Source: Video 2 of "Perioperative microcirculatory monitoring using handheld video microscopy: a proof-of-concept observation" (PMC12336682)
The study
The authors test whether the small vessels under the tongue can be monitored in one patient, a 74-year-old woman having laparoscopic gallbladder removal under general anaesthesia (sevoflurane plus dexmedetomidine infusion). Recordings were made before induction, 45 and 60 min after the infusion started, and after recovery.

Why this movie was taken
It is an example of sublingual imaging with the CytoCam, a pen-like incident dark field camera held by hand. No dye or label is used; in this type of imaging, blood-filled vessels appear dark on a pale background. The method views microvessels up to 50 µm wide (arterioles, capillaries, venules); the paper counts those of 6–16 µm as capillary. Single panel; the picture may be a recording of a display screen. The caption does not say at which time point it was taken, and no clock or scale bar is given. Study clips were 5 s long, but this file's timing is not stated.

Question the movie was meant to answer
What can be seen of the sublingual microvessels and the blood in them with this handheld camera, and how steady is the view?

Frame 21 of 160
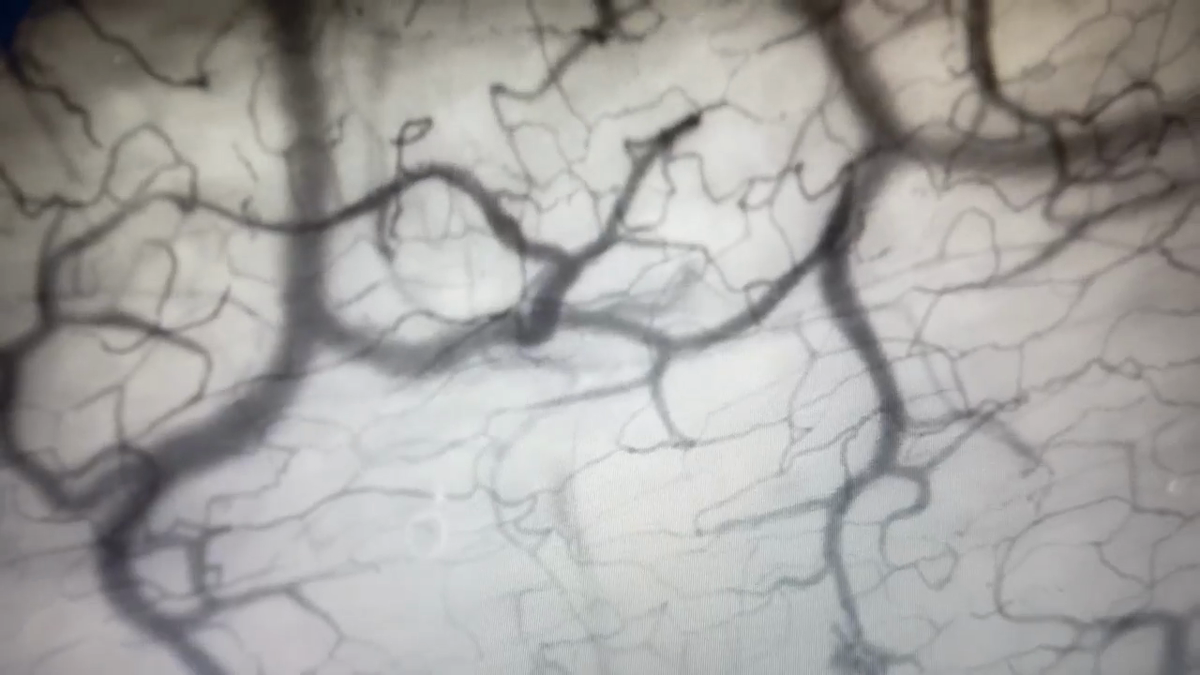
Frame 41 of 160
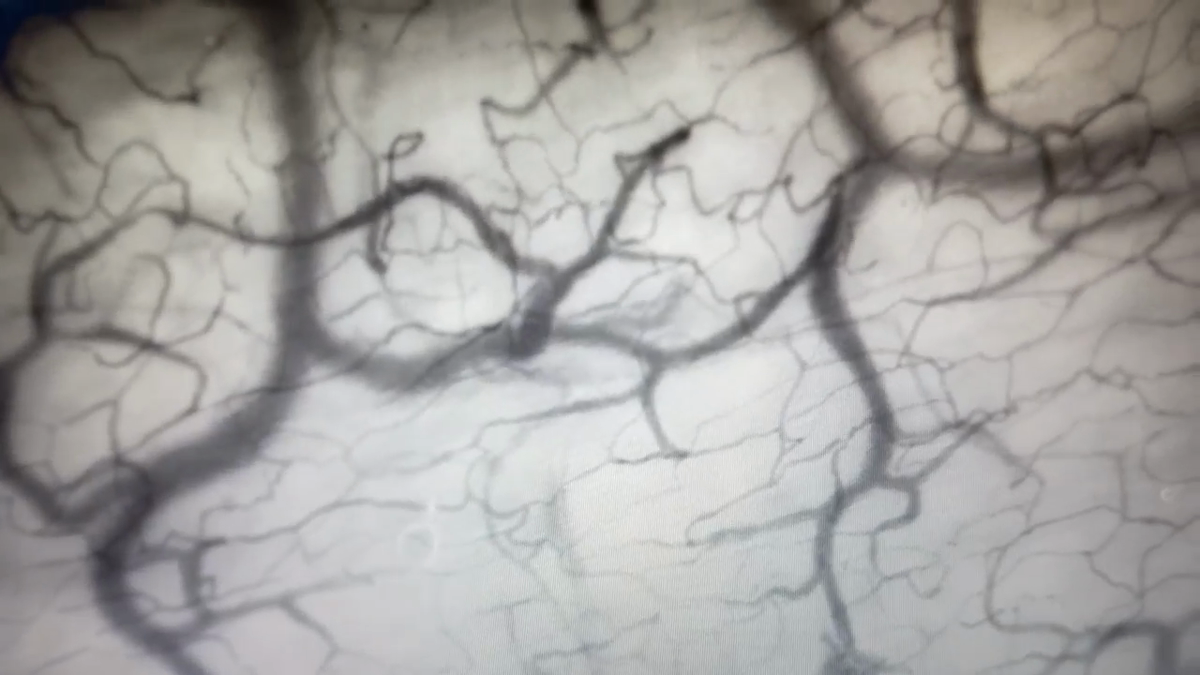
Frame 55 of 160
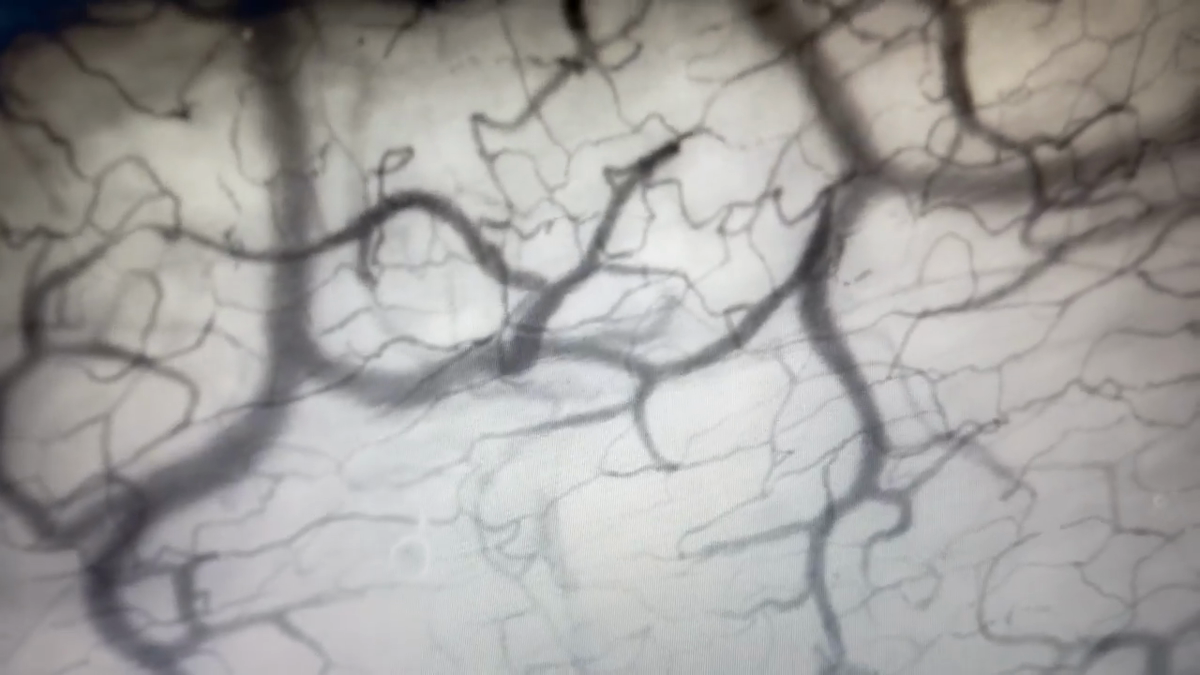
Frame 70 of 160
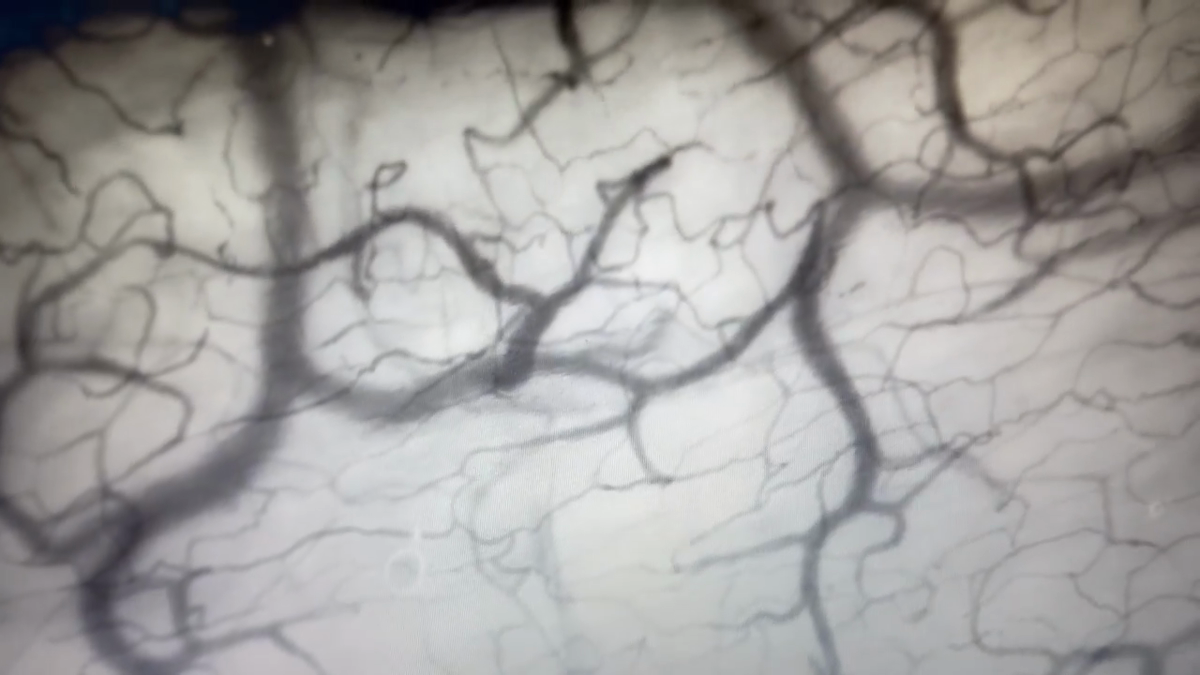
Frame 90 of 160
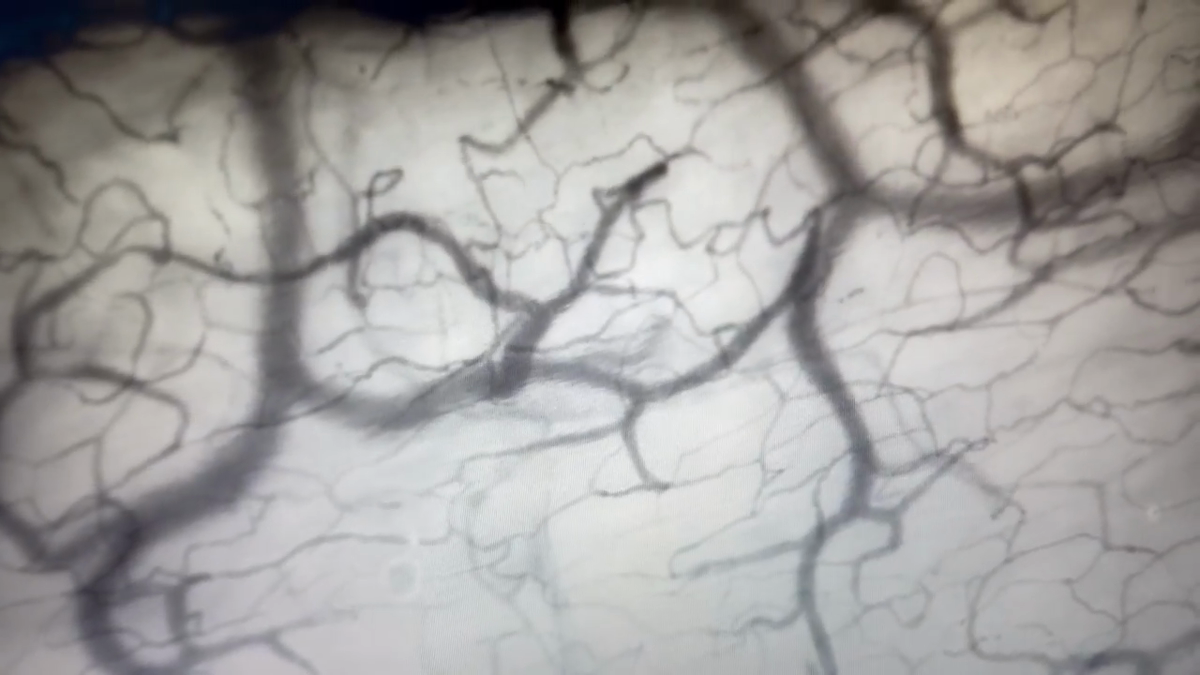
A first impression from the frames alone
Waves of cell-poor blood pass through the venules about every 50 frames. Seen: paler blood leaves the tributary end of the arch at about frames 10, 62 and 113 and travels as a front toward the stout stem. The feeder is palest at about frames 14, 64 and 115. A matching front runs down the blunt-ended branch. A replayed loop is unlikely, because one-off events occur between waves: a gap crosses the side vessel at frames 82-104, and the fine link fills by about frame 112. Inference: the heartbeat is the likeliest driver, reaching unusually far into the venous side; ventilation, rhythmic vessel tone or display timing remain possible. The background describes the view as a way to count and size vessels and does not mention such a rhythm.

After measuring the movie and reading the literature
Blood darkens and pales rhythmically under the tongue
In one video of the vessels under a patient's tongue, blood in five of eleven traced vessels turns from dark to pale three times at even spacing, most likely with the heartbeat, but no heart trace was recorded with it and similar pulsing is already known.

No heart or ventilator trace, clock or frame rate comes with this movie, so the cause of the rhythm cannot be tested. What can be tested is whether the rhythm is there.

It is, in part of the field. Of 11 vessel paths traced, 5 repeat at about 50 frames beyond a red-noise null: arch, stem, feeder, blunt branch and hook. The first three are connected. Four others show nothing and two are inconclusive. In the arch, all three dark-to-pale fronts travel downstream at about 10 px per frame, and the rhythm is missing from tissue, the deep venule and the arch above the point where a thin branch joins. A focus or exposure change would not do this. Onsets in arch, blunt branch and hook fall within about 7 frames of each other, and the stem follows later.

The paper's second video shows the same field and is the same clip replayed about 1.7 times slower: fine patterns match in 3 of 4 vessels, best in the arch, r = 0.83. The waves stretch with it, so the phone and screen did not make them. It is not an independent repeat. A jump at its frame 45/46 looks like a restart. The frames before it fit the end of the first movie best on average, but 2 of 4 vessels alone prefer other offsets, so I hold this loosely.

If the movie is one pass of a 5-s clip, as the Methods say of the study clips, waves come about 38 times a minute. That is too fast for usual ventilation and possible for a slow heart under dexmedetomidine and fentanyl. Against this, the paper says heart rate stayed within 10-20% of normal, and many vessels lack the rhythm. I put the heartbeat at 0.6 and local flow oscillation at 0.2.

One measurement went against my first reading. I had thought flow sped up with each front. With the front removed, the remaining texture does not move in any of six windows, so speed cannot be read. Whether paler means fewer cells is also untested.

The paper reports counts and densities only; its one figure shows the device. The nearest work, PMC5643323, already ties light and red-cell speed in human capillaries to the heartbeat with an ECG, and normal retinal venules pulse mildly (PMC11182162). "Unusually far into the venous side" is not warranted. What is left is a clear example, in one clip of one patient, of travelling colour fronts in sublingual vessels, which ten searches did not find in print.

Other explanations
LOCAL FLOW OSCILLATION OR VASOMOTION (0.2): restriction to some vessels and only three cycles leave this open; near-equal onset in arch, blunt branch and hook argues for a shared driver.
VENTILATION (0.1): needs a clip of about 10 s or more, or unusually fast breathing.
DISPLAY OR PHONE TIMING (0.03): the same waves stretch with playback in mmc3, so the rhythm is in the source; real time remains unknown.
LOOP EVERY 51 FRAMES (0.03): deep vessels drift about 15 px relative to superficial ones, nearly monotonically, over 160 frames; vessels repeat at different lags (48 to 54) or not at all. Self-match is still high in the arch (0.75) against the cross-movie match (0.83), which alone would not exclude a loop.
FOCUS, EXPOSURE, DRIFT (0.04): these do not travel, and tissue and deep venule lack the rhythm. Slow darkness drift is present and was removed by detrending.

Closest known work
NEAREST: PMC5643323 (opened, passages): nailfold video capillaroscopy with ECG shows heartbeat modulation of red-cell speed in capillaries and of remitted light. Same: rhythmic light change in human microvessels under video microscopy. Differs: it has the ECG; it is nailfold capillaries with tissue-wide light change, not fronts travelling in collecting vessels.
PMC11182162 (opened, passages): normal retinal venules pulse with arterial inflow at lower amplitude. Same: venous-side pulsation is normal. Differs: larger retinal vessels, speckle velocity.
PMC6584696 (opened, passages): sublingual space-time diagrams of red-cell velocity; no such fronts in the passages read.
PMC9967909 (opened, passages): sublingual local velocity in sickle disease; the keyword search found no pulsation.
PMC4512989, PMC4722634 (opened, passages): camera field of view and image quality; the latter equates 5 s with about 150 frames.
PMC8881135 (search abstract only): pulsatile ECMO and sublingual CytoCam in dogs.
LEFT AS NEW: only the visible travelling dark-to-pale fronts in some sublingual vessels of one clip.

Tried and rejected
Pulsing flow speed: first seemed present, then failed when the front was removed; withdrawn. Reading the source frame rate from frame-to-frame change: a 0.25 per frame peak occurs in both movies despite different playback speed, so probably compression. First registration gave no output; rewritten. Hand landmarks between movies fitted poorly, 4-13 px; paths were drawn separately. Left vessel rejected for cross-movie timing (offset -93, slope 1.46). The raw kymograph is dominated by slow darkness drift. mmc3 frames 203-208 treated as a registration failure. An earlier claim that the restart match held in three vessels was narrowed after a check.

